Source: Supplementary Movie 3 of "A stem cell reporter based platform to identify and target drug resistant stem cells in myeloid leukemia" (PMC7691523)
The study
The authors work with a mouse model of blast crisis chronic myeloid leukemia (bcCML), driven by BCR-ABL and NUP98-HOXA9, and test what the cell surface proteoglycan syndecan-1 (Sdc1) does in it.

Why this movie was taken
It is the Sdc1 knockdown half of a pair; the companion movie shows control leukemia cells. bcCML cells carrying an shRNA against Sdc1 were transplanted into irradiated dsRed NOD SCID mice, and the bone marrow of the calvarium (skull) was filmed by confocal microscopy in the living, anaesthetised recipient 10-15 days later. Green: leukemia cells (the movie legend says Msi2 reporter bcCML; the figure legend says the shRNA vector). Magenta: actin-dsRed of the recipient. Cyan: blood vessels, labelled by injected anti-VE-cadherin antibody. White arrowheads, added by the authors, track individual cells of interest. Single view, 20x objective. Frame interval, duration and scale are not given. Identification rests on the caption and file order; no label in the frames states the treatment.

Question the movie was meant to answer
Where are Sdc1 knockdown leukemia cells relative to the vessels, and how, if at all, do individual cells move?

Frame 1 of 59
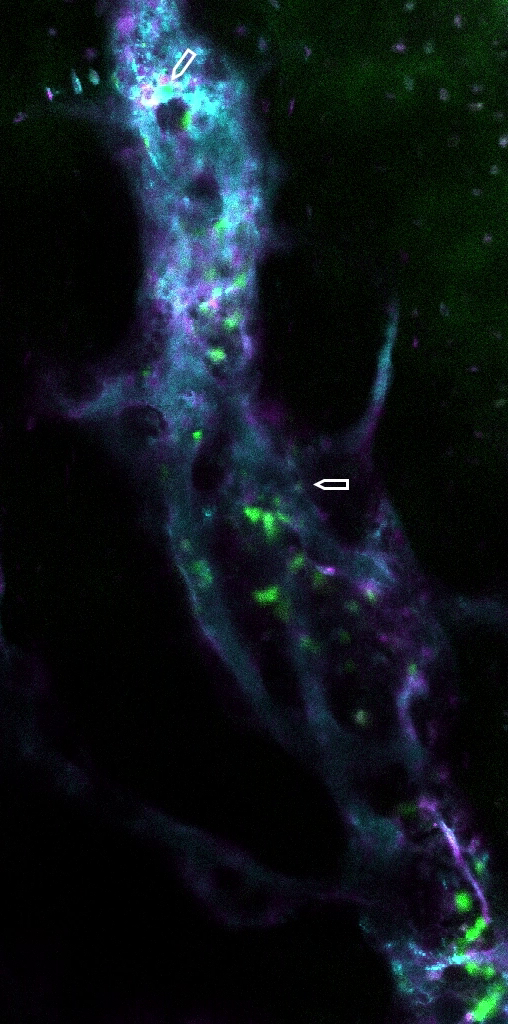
Leukemia cells have engrafted a strip of skull marrow, where they share space with the sinusoids, thin-walled vessels that normally carry slow blood flow and let blood cells pass between marrow and circulation. Antibody to VE-cadherin, the adhesion protein of endothelial junctions, outlines a wide, branching vascular bed. Actin-dsRed marks recipient cells, probably endothelium, stroma and surviving blood cells; the small dsRed-positive flecks in the dark tissue alongside may be osteocytes in bone.

Syndecan-1 carries heparan sulfate chains that, in other cells, bind matrix and chemokines and cooperate with integrins. Its loss could therefore alter how leukemia cells grip the vessel wall, respond to guidance cues or crawl. The movie tests whether knockdown cells settle, migrate or stay put.

At the start, reporter-positive cells lie singly and in small groups, many against or among the VE-cadherin-labelled vessels, with a denser cluster at the far end of the strip. In one view, overlap cannot separate a cell inside a vessel from one just outside it. The rounded unlabelled gaps may be adipocytes, which often expand after irradiation, or unlabelled cells. Most leukemia cells look compact, but shape alone cannot reveal motility; that needs the coming frames.

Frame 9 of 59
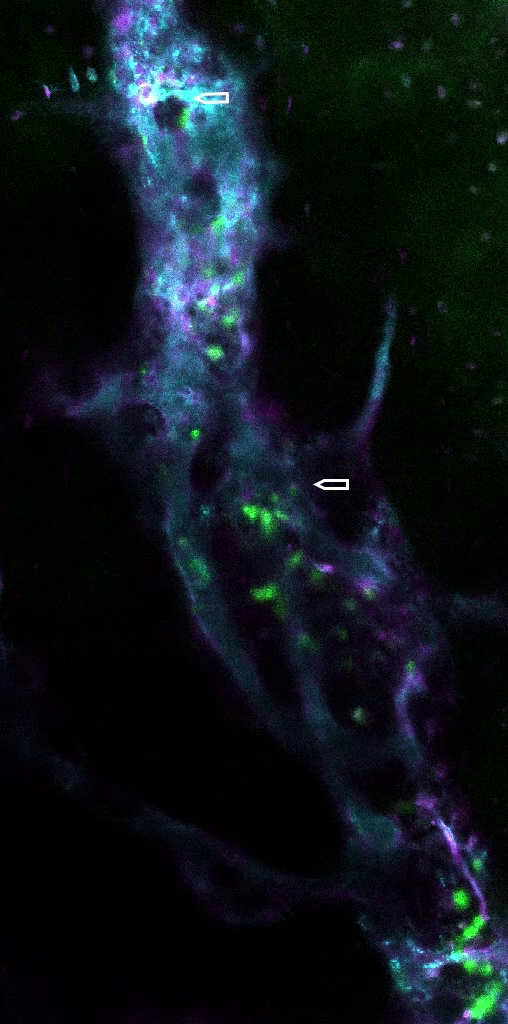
Most Sdc1 knockdown cells hold their ground in this interval. The small groups between the sinusoids, the cells in the vessel-rich upper marrow and the dense far cluster keep their neighbours and nearly the same outlines, while the vessel network also stays in place. Leukemia cells overlapping VE-cadherin signal are therefore not floating freely in blood: they are either outside the endothelium or held against it. Integrin binding to VCAM-1 and CXCL12 signalling probably contribute, though neither is imaged; in another mouse leukemia, blocking the CXCL12 receptor CXCR4 drove cells out of the marrow (PMC6446728).

The marked cell in the upper marrow is an exception. It begins as a clear reporter-positive body within strong VE-cadherin signal on the rim of the rounded gap and stays there through the opening images. It then slips along the rim by about two of its own widths and becomes hard to separate from the vessel label. A rest followed by a move along a border suggests crawling on a surface, although slow flow could also drag a loosely held cell. The reporter-positive cell on the gap's flank stays fixed.

The lower marked cell, small and dim, creeps about one body width toward the nearby leukemia cluster, which does not move with it.

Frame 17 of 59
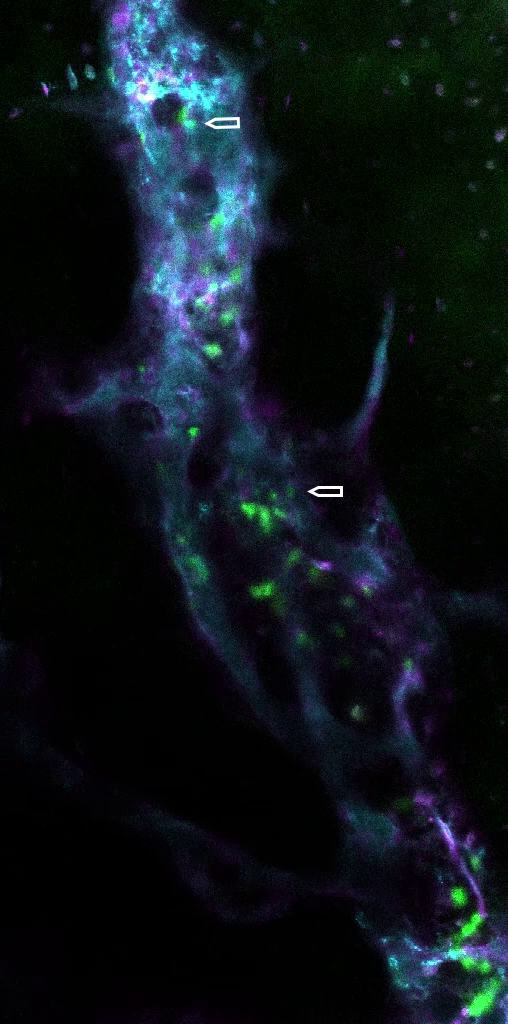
The cell tracked in the upper marrow is crawling or being carried slowly along the rounded gap, which strengthens the reading from the last interval. It continues along the rim in short steps, then rounds the gap's flank in a longer one and comes to lie against the reporter-positive cell fixed there, about five body widths from where it began the interval. Because it can be followed from the rim in successive images, an extension of the fixed cell is less likely. Short, uneven steps that hug a border fit actin-driven crawling along a surface better than free transport in blood, which would carry a cell away quickly, but a cell dragged along a vessel wall by slow flow could look similar.

The body looks strongly VE-cadherin-positive, yet the label at this place hardly rises when the cell arrives. Most of that signal therefore belongs to vessel wall above or below it, and gives little reason to call it a host cell that took up antibody.

The lower marked cell shifts only a fraction of its width, still toward the nearby leukemia cluster. The other knockdown cells keep their places, so loss of Sdc1 does not visibly set this population moving, though only the control movie can show whether motility is reduced.

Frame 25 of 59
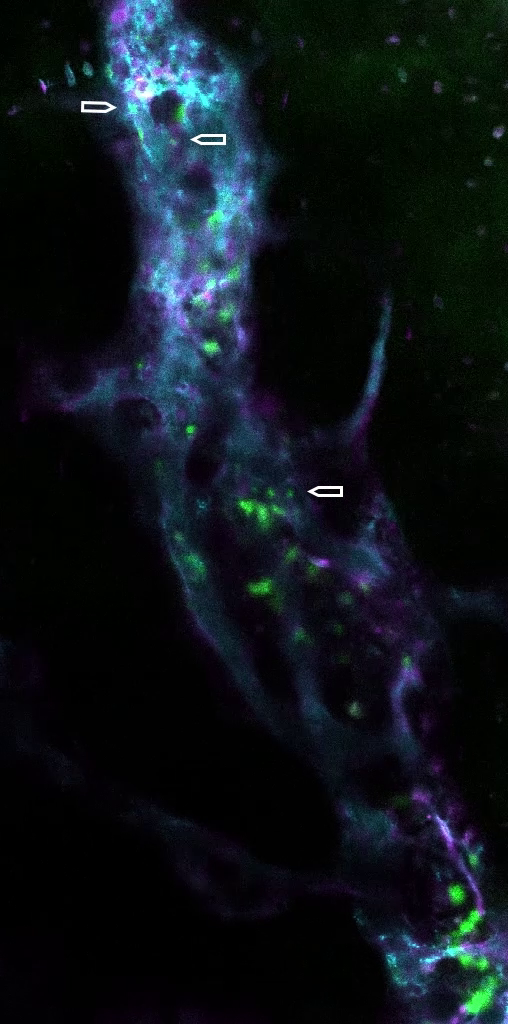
The tracked cell in the upper marrow now leaves the fixed leukemia cell, which supports its being a separate moving cell. It slides along the neighbour's flank and continues beyond the rounded gap, farther into the vessel-rich marrow, covering between three and four body widths in all. Its reporter signal weakens on the way, most simply because it is moving out of the optical section, although shape change or signal loss is possible. The VE-cadherin signal over it falls as well, but this follows the fainter vessel label it is now crossing, so the antibody does not appear to travel with the cell.

A second marked cell appears across the gap. It is a small reporter-positive body against dense VE-cadherin signal, advancing about one body width and then holding still. Nearer the field edge, an unmarked reporter-positive body also slides along the strip by at least two widths before fading, so the marked cells are not the only ones on the move here.

The lower tracked cell creeps less than one body width and now lies alongside its cluster. Most other reporter-positive cells remain in place, so motility is confined to few cells.

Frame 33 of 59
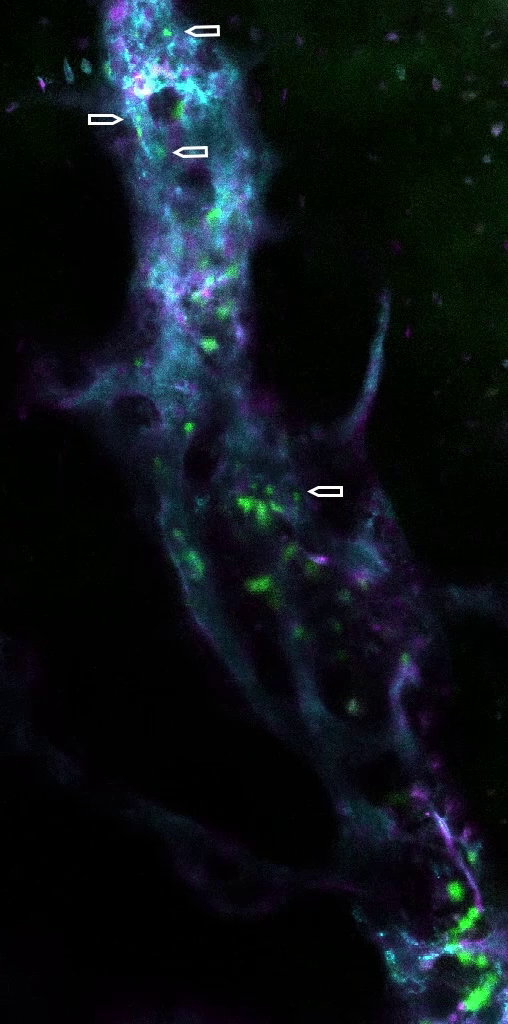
At least three marked reporter-positive cells now move through the upper marrow, so knockdown does not abolish movement, though it may still slow it. The first tracked cell almost rests at the start, regains clearer reporter signal, then creeps on in slightly longer steps from the rounded gap toward a thin, VE-cadherin-bright strand, dimming a little at the end. That recovery argues against permanent signal loss and fits movement in and out of focus. It crosses this vessel-rich region without adding VE-cadherin signal of its own, which favours a leukemia cell over a phagocyte loaded with antibody, without proving it.

Across the gap, the second cell emerges from the dense endothelial label, pausing and then advancing along the strand to lie next to a small reporter-positive cell anchored there. A third cell enters from the field edge and advances by at least three body widths.

All three progress broadly along the marrow strip in the same direction while neighbours stay fixed, excluding tissue drift. The first two pass on opposite sides of the gap and head toward the same place beyond it, as they would along branches of one vessel that rejoin. They may be following a vessel wall, a chemokine cue or slow flow while adherent.

The lower marked cell also moves, by a little more than one body width, and has begun to leave its cluster behind.

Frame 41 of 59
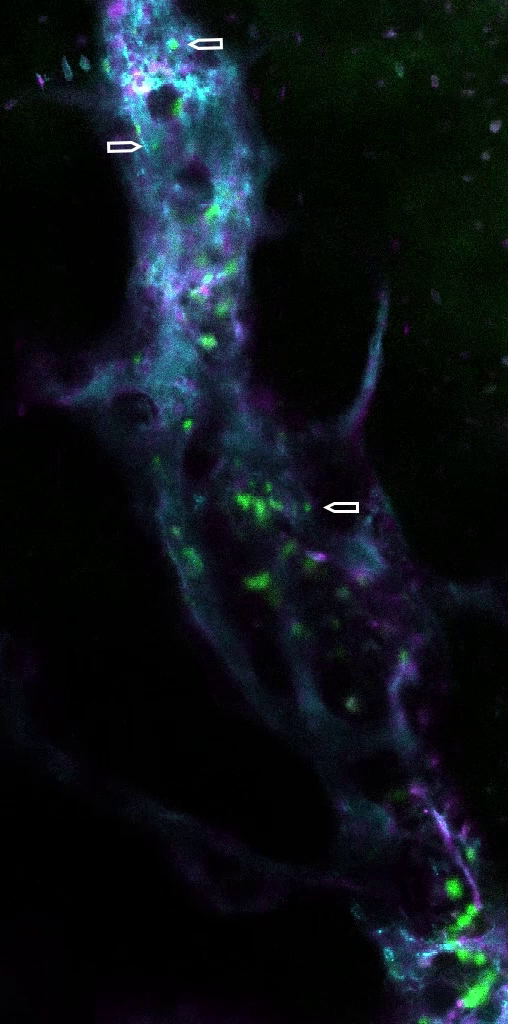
A few Sdc1 knockdown cells keep moving while the groups around them stay anchored, and another now passes briefly through the lower marrow. This cell first shows faintly at the border of a wide, lightly VE-cadherin-labelled vessel, brightens over it some six body widths farther on, then advances in shorter steps while dimming to a trace. It is much the fastest mover so far and does not pause. Slow transport in the vessel, rolling on its wall and quick crawling through the focal plane could each explain so short an appearance.

In the upper marrow, the first tracked cell takes its longest steps, passing the end of the strand and then disappearing, probably by changing depth. The second passes the small anchored cell on the strand and follows nearly the same path about five body widths onward, dimming as it goes, so a shared surface or vessel branch is plausible. The third cell advances about two widths and then settles. Its reporter overlaps VE-cadherin signal that was already there and does not rise on its arrival, so this overlap does not mark it as an antibody-bearing host cell.

The lower marked cell rests, then late in the interval makes its largest move so far, more than two body widths, away from the leukemia cluster it had passed.

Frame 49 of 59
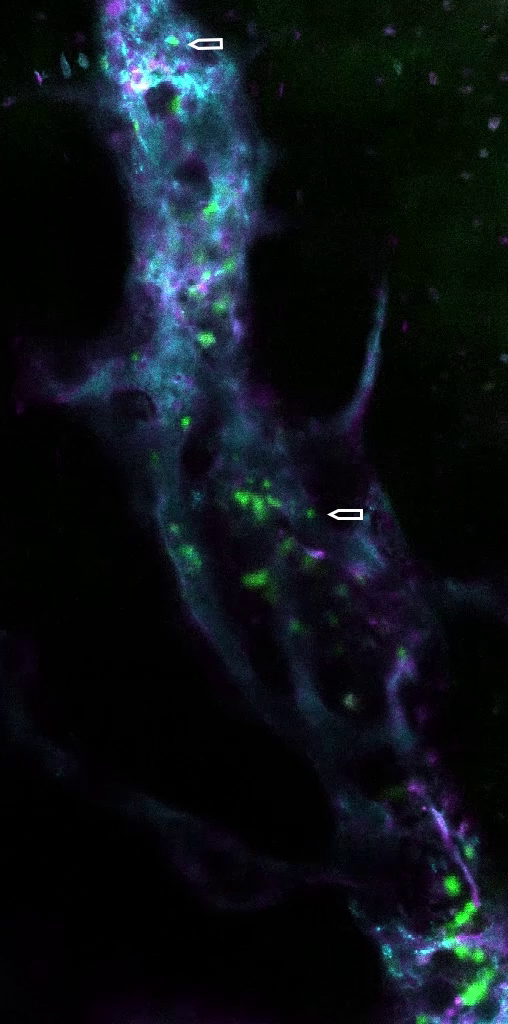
The moving knockdown cells mostly pause or slip from view, and the marrow is close to static again. The lower tracked cell takes one more step of about one and a half body widths away from the leukemia cluster, early in the interval, completing the run it had begun, then rests. Its anchored neighbours do not share that shift, so the cell itself moved. A run between two rests fits intermittent crawling better than passive jostling.

Near the field edge, the third cell has stopped beside VE-cadherin signal and keeps its compact outline, with no sign of spreading or turning. It may be adhering there, but arrest alone does not show how it is held.

The second cell, no longer marked, creeps a little farther along the strand as a faint body, reaches its end, and is lost by the close. It probably changed depth, since the strand itself remains; entry into the circulation cannot be inferred.

No new traveller stands out, so movement in this knockdown marrow looks sparse and episodic. Whether Sdc1 loss causes that requires the control.

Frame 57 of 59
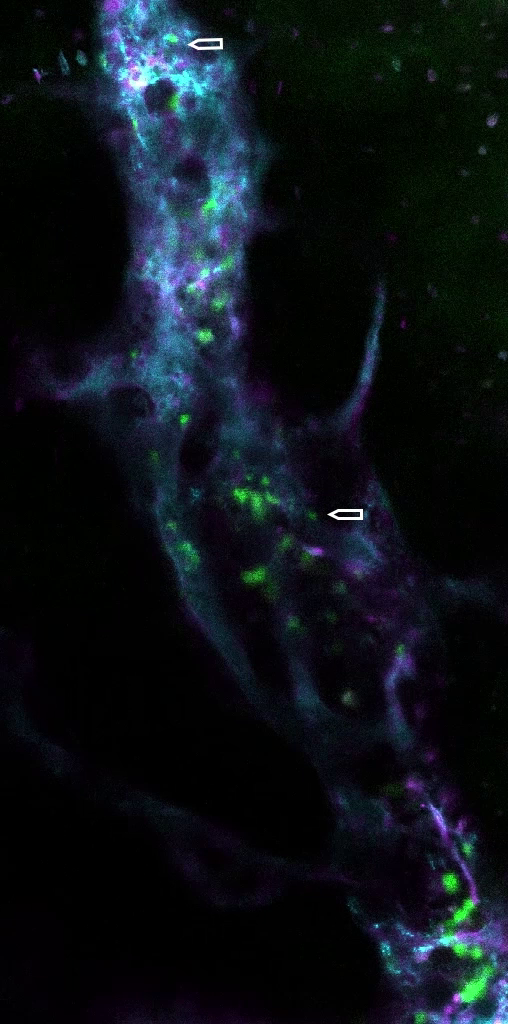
The knockdown leukemia cells are almost entirely at rest as the movie nears its close. The third cell, near the field edge, stays beside VE-cadherin signal without a further step, a turn or visible spreading, so it looks arrested in place, though what holds it is not shown.

The lower tracked cell is the exception. After its rest it creeps on by nearly one body width, in small steps and in the same direction as before, and its reporter signal fades while the small leukemia cells beside the cluster keep theirs. Bleaching across the field would not single it out, so the cell is probably also shifting in depth, a movement this single plane cannot measure.

The clusters and vessels keep their arrangement. Over the whole movie, most Sdc1 knockdown cells stay anchored in vessel-rich marrow while a few move intermittently. Retention on matrix or vessel walls without Sdc1 is plausible, but adhesion was not imaged, and any effect of knockdown on motility depends on the control.

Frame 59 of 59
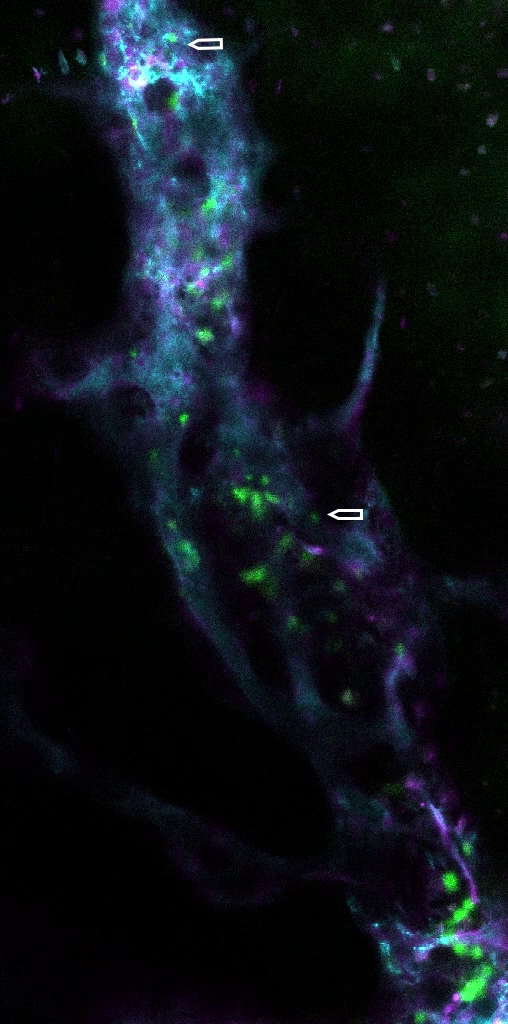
The Sdc1 knockdown cells make almost no detectable move at the end. The cell near the field edge stays exactly where it stopped, beside VE-cadherin signal. The lower cell remains dim and lies perhaps half a body width farther from the leukemia cluster, barely above the wobble of its anchored neighbours, so its slow creep may be continuing.

This interval adds only one new view of the marrow, which cannot separate a pause from lasting arrest, since tracked cells rested between steps earlier. The untracked groups and the vessels also keep their arrangement, which again points to cells lodged in the marrow or held at vessel walls rather than carried by blood. What holds them, perhaps integrins or chemokine signalling, was not imaged, and whether Sdc1 loss makes such rests longer or more common can be judged only against the control.

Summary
The leukemia cells occupy skull marrow threaded by sinusoids, where adhesion can hold blood-forming cells and guidance cues can move them. Syndecan-1's heparan sulfate can support both in other cells. In this movie, most reporter-positive cells stay lodged from frame 1 to 59, apart from a slow shift shared by the whole tissue.

Against that background, a few cells move in uneven steps. The first tracked cell rests through frame 5, slips along the rim of the gap, rounds its flank by frame 17 and continues along the strip until it is lost after frame 37. The second passes on the gap's other side from about frame 21, follows a VE-cadherin-bright strand and fades by frame 49. The third enters from the field edge near frame 27 and stops by about frame 39; an unmarked one moves there between frames 17 and 25. Between frames 35 and 41 another cell crosses a wide lower vessel, faster than the rest. The lower tracked cell creeps past its cluster from the start and makes its largest move between frames 37 and 43. Intermittent crawling among anchored cells explains most of this best, but slow flow could contribute.

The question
The movie answers the question partly. Most Sdc1 knockdown cells lie beside or overlap VE-cadherin-labelled vessels and keep their places relative to them, as frames 1, 33 and 59 show. A single plane cannot tell whether they lie inside, outside or within the vessel wall. A few cells move: the upper ones mainly in frames 5 to 47, and the lower one throughout, with rests. The 59 frames hold only 30 distinct images, so brief pauses cannot be resolved, and speeds cannot be given without scale and frame interval.

In the companion control movie, many round cells outside the vessels also stay put, while reporter-positive bodies appear, vanish or streak within a vessel from one image to the next. That is more transient movement than here, but the control field holds far more leukemia cells, shows a different vessel and changes abruptly midway. It fits less movement after knockdown without establishing it; matched intervals and more animals are needed.

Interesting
First, the moving cells, including the lower one, travel broadly the same way along the strip, opposite to the slow tissue shift. The first two pass on opposite sides of the gap and then follow nearly the same path, as if along vessel branches that rejoin. They may share a surface, a chemokine gradient or gentle flow. Confidence in the shared path is fair, in its cause low. Drift-corrected 3D tracking with a flow tracer, then CXCR4 blockade, would test this; in another mouse leukemia, blockade mobilised cells without slowing those left in the marrow (PMC6446728).

Second, the small reporter-positive bodies beside the central cluster do not become more numerous. Faint ones present in frame 1 brighten by frame 59 while the large cluster cells dim somewhat. A slow focus shift is the simplest cause, though changing reporter levels or small movements in depth could contribute. Z-stacks with a constant nuclear label would separate these.

Third, some moving bodies look VE-cadherin-positive (frames 17 and 49), but the label at those places hardly rises when they arrive, so they mostly overlap vessel signal. The movers are also smaller than most anchored cells, which could mean cells cut off-centre, fragments or another cell type. A macrophage marker and membrane label, imaged in 3D, would decide.

